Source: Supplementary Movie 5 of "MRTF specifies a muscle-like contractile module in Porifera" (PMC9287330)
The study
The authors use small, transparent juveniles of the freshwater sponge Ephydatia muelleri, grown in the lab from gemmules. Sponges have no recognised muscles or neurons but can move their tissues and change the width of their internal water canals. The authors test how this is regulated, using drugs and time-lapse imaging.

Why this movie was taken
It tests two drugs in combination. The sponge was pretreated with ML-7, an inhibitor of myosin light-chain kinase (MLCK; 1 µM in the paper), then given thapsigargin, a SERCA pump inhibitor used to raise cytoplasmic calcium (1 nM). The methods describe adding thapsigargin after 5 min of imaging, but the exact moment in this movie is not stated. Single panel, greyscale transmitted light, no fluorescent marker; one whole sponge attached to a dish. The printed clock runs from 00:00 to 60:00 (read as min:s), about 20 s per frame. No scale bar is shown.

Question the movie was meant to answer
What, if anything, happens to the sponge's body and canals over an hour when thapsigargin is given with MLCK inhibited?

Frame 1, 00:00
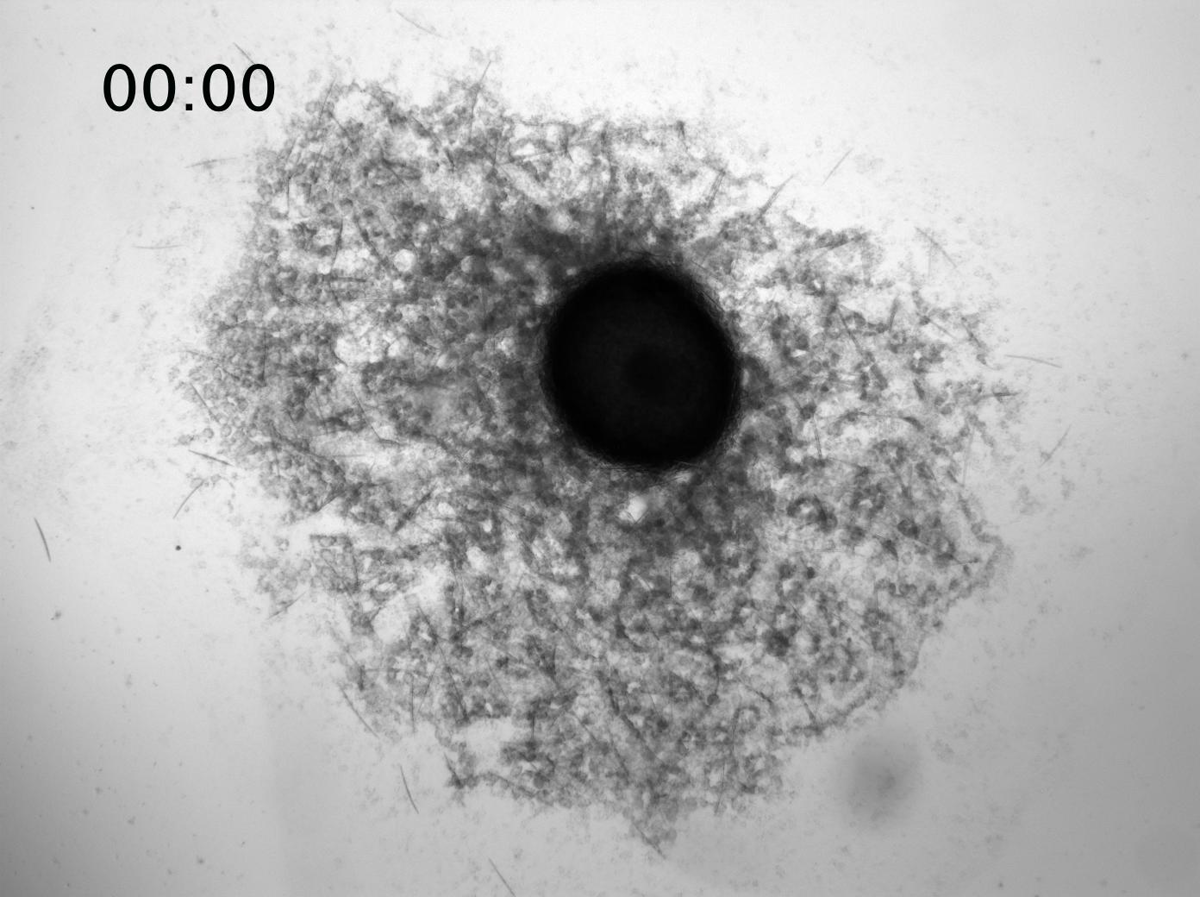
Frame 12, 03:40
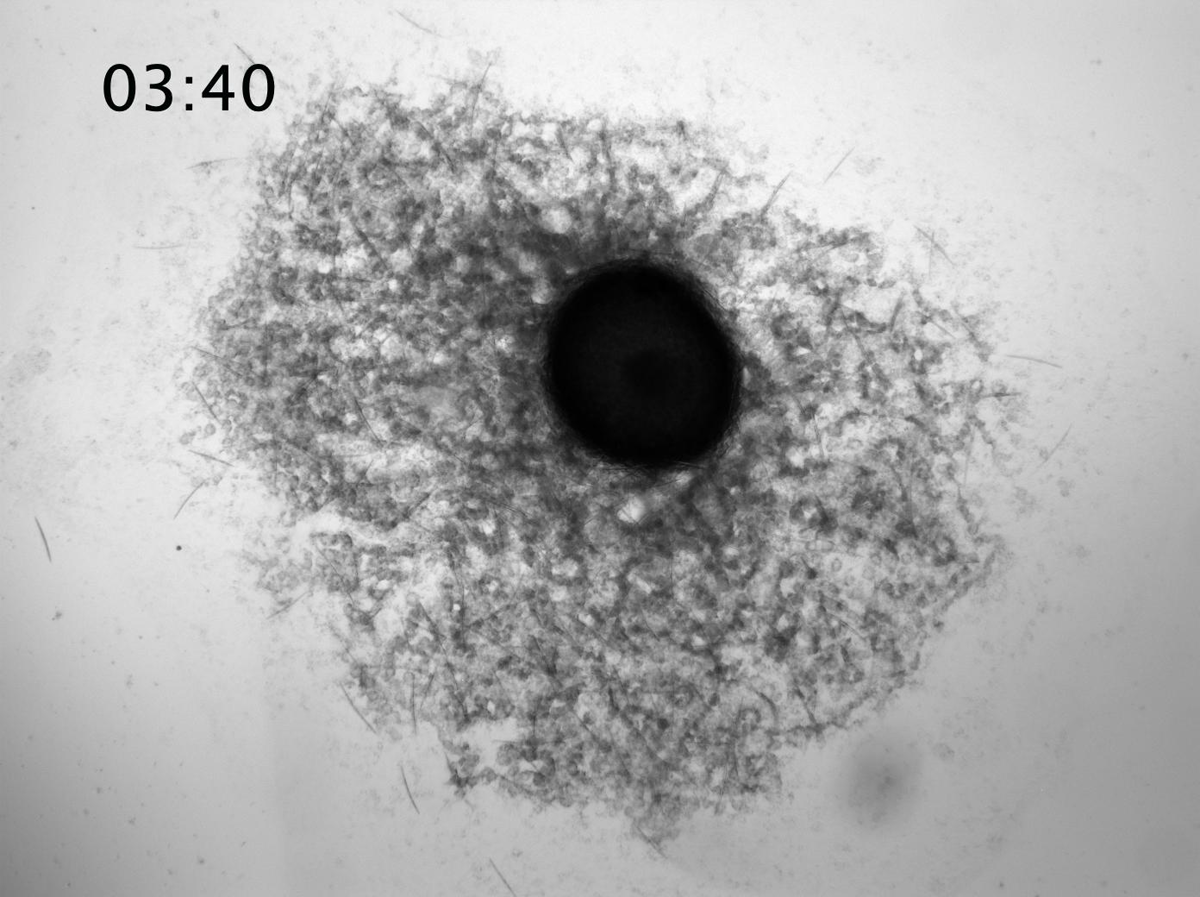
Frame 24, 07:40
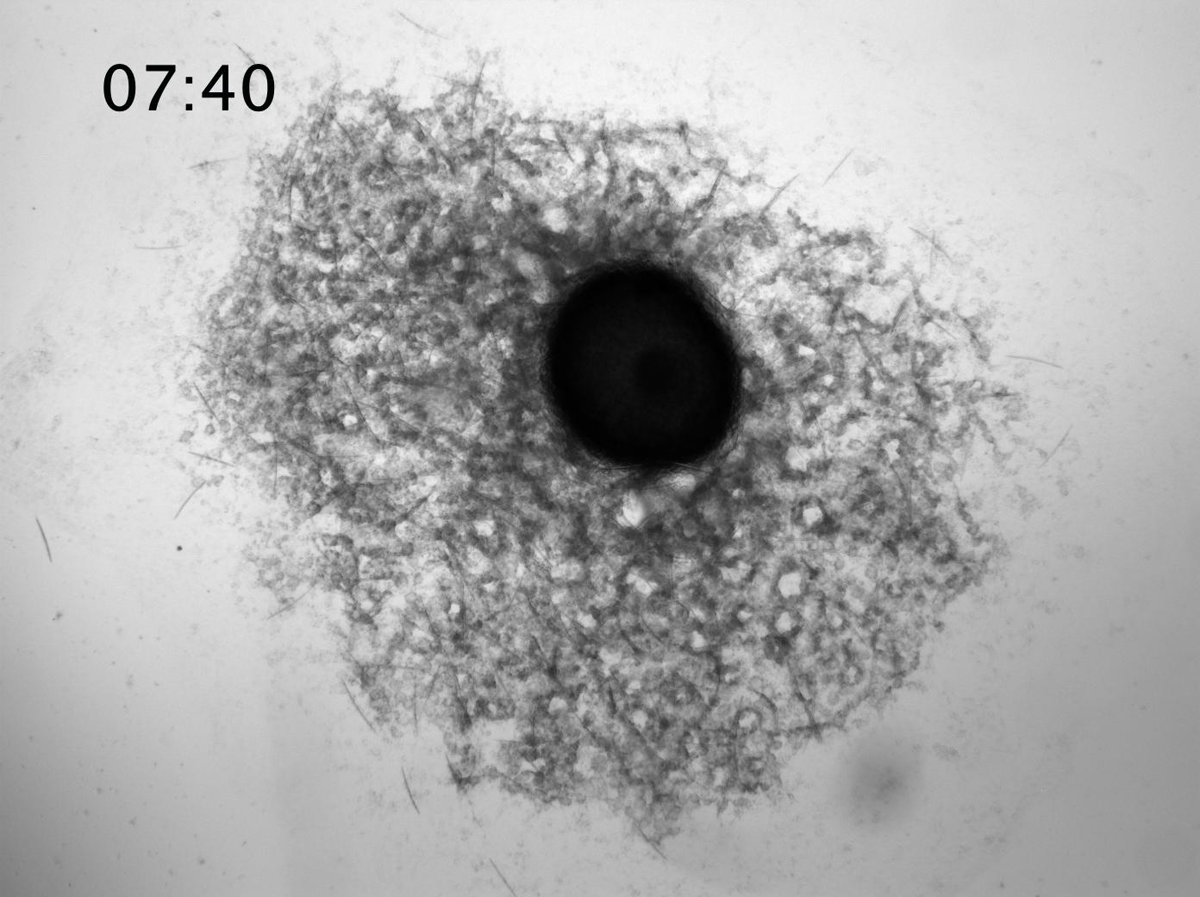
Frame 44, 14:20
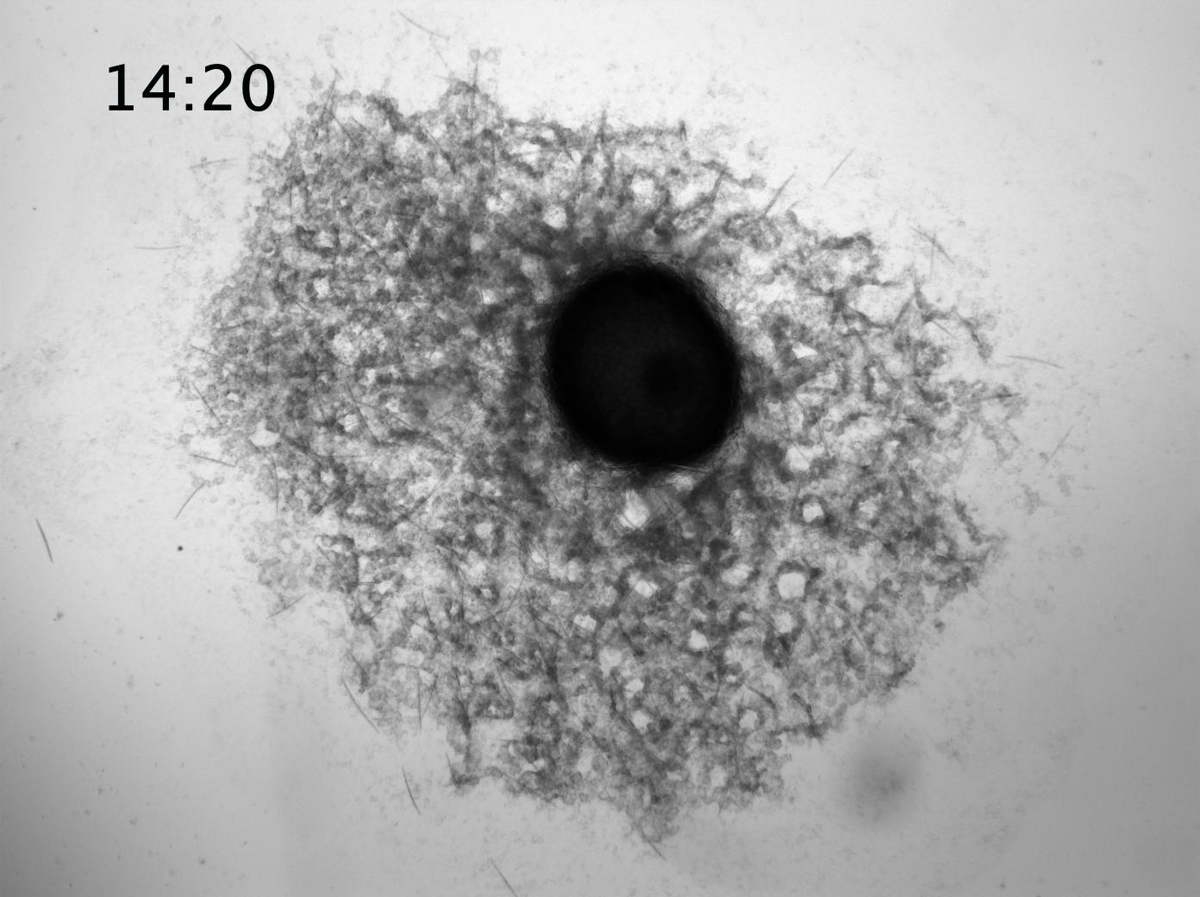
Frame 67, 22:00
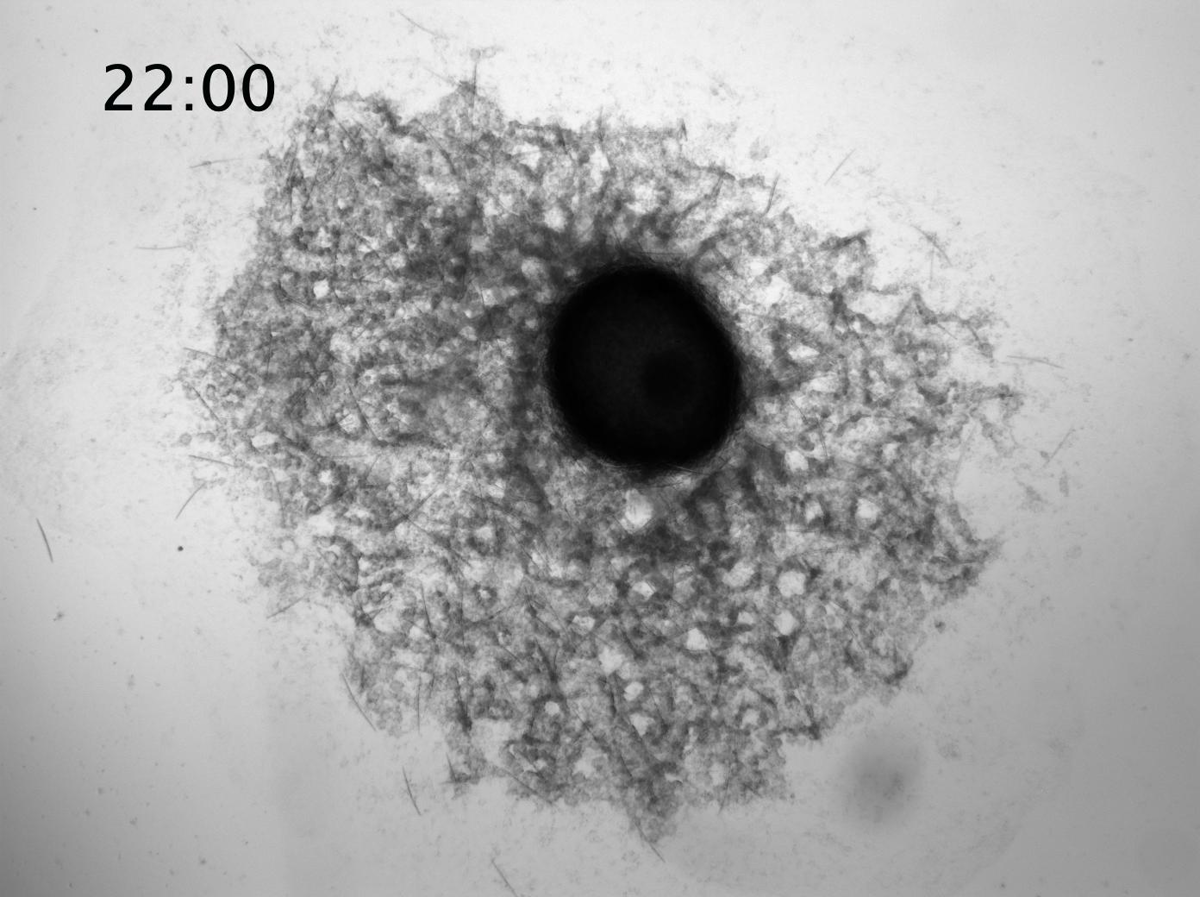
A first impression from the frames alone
The largest remodelling comes first and decays, as if the sponge were already responding when the clock starts. Frames: broad ragged gaps on the left fill in while rounded lumens open below and to the right of the husk. The change starts at once and has slowed by about 14 min. Established knowledge: in normal Ephydatia contractions excurrent canals expand in an inflating phase. Inference: this could be an inflation phase that begins but never reaches the contraction step, which would place the MLCK-dependent step after the first redistribution of water. It could equally be a response to handling, settling under ML-7, or a drug addition that does not match the printed clock.

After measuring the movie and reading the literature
Sponge's inflow canals reopen early under MLCK block
In the first quarter hour of this one movie, about half of the sampled bright spaces in the drug-treated sponge open up; they are probably inflow spaces, so this is the opposite of the inflation that starts a normal contraction, and the paper already plots it without comment.

What cannot be settled comes first. There is one ML-7 movie and one sponge, with no vehicle, no ML-7-only control, no marked addition time and no footage before the clock. The cause of the early change is therefore untested.

What is seen. Body-wide change, corrected for noise and lighting, is about twice as large in the first 6 min as after 20 min, without matching drift or loss of focus. Of 62 sampled bright lumens, 29 open, 1 closes and 32 change little. Opening is near zero for 1-2 min, peaks at 5.3 min (95% 4.7-6.0, across lumens) and fades by 15-18 min. So it neither starts at once nor simply decays. Other measurements also cut against the first reader: the largest mode of change is slow and hour-long; only two of three left gaps shrink early; ragged area across the left region does not fall in the first 12 min. Picking late-bright lumens exaggerates opening: an L-NAME movie gives a hump about half as large.

Which canals are these? Probably incurrent ones opening and excurrent ones narrowing. In Movie 1, bright lumens close in phase I and reopen in phase II, as the paper's incurrent trace does. Here, dark puckers open in the same way (seen, not counted). The authors' own diameters for this sponge show incurrent canals near 1.15-1.2 at 10-18 min and excurrent canals falling from the start. The incurrent error bars are wide; the excurrent fall is the firmer half. Inflation is the reverse, and thapsigargin without ML-7 produces it in the two movies supplied. The inflation reading therefore has the wrong sign.

Why it happens is inference. Recovery from a slightly contracted or disturbed state is my leading guess, at about even odds. A relaxing response to the solution exchange or drug is the main rival: the near-zero start and the peak near the stated 5 min addition favour it, the onset before 5 min speaks against it. Slow relaxation under the inhibitor has a parallel in Supplementary Fig. 2C, with 25 uM para-amino blebbistatin.

The change is already plotted in Fig. 4C, under the words 'limited effect'. What remains is a caution: diameters are normalised to the first frame, and this sponge began to change within about 2 min, before the stated addition, so part of the plotted change may be baseline. The paper's conclusion that no contraction follows is not challenged.

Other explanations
1. Response to the solution exchange (half the water is swapped) or to thapsigargin, in the relaxing direction: about 32%. For: near-zero opening at 0-2 min, then acceleration, peak 5.3 min close to the nominal 5 min addition. Against: opening begins before 5 min with no kink there. A field-wide dip at about 0:40-2:20 could be an earlier unmarked addition, but Movie 1 dims early too.
2. Continuing relaxation from ML-7 itself: about 12%. For: para-amino blebbistatin at 25 uM gives incurrent about 1.2-1.3 and excurrent about 0.65-0.8 soon after addition (Supplementary Fig. 2C). Against: a 2 h ML-7 pretreatment (stated for the ink assay) should be past its fast phase.
3. Inflation that starts and stops before contraction (first reader): about 4%. Against: wrong sign; excurrent canals never widen on average in Fig. 4C, against about 1.9x with thapsigargin alone and 1.5x after L-NAME.
4. Drift, focus, lighting or selection as the whole effect: about 2%. Selection does add to it (L-NAME hump), but whole-body change without selection also decays, and lumens can be seen opening.

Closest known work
Nearest: PMC9287330 (source, opened). Fig. 4C is the same sponge and same change, as diameters; Supplementary Fig. 2C is the same polarity after another myosin inhibitor. Left as new: only the finer time course (opening from about 2 min, peak 5.3 min, 29 of 62 lumens) and the visual match to phase-II reopening.
PMC11883242 (passages read): E. muelleri; 20-40 uM ATP slightly constricts excurrent canals with little or no expansion; the opposite is generally assumed in incurrent canals. Similar weak polarity, different stimulus, no MLCK block.
PMC3890488 (passages read): channel blockers reduce or remove inflation in E. muelleri; few molecules make a sponge relax. Different target, no ML-7.
Ruperti et al. 2024 (known only as cited in PMC11883242; not found): nitric oxide expands excurrent canals in Spongilla, the opposite direction.

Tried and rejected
Round versus ragged area over the whole body: dominated by merging and splitting, ragged area stays 10-12%. Raw frame differences: mostly noise (about 2.5 grey levels), replaced by noise-corrected change. Fixed-threshold areas of 10 lumens: zero early for most, so onset was taken from brightness. Dating the addition from field brightness: ambiguous. First script returned nothing, redone. Not done: per-lumen counts of opening and closing in Movies 1-4, and exact registration of the Fig. 4C masks.

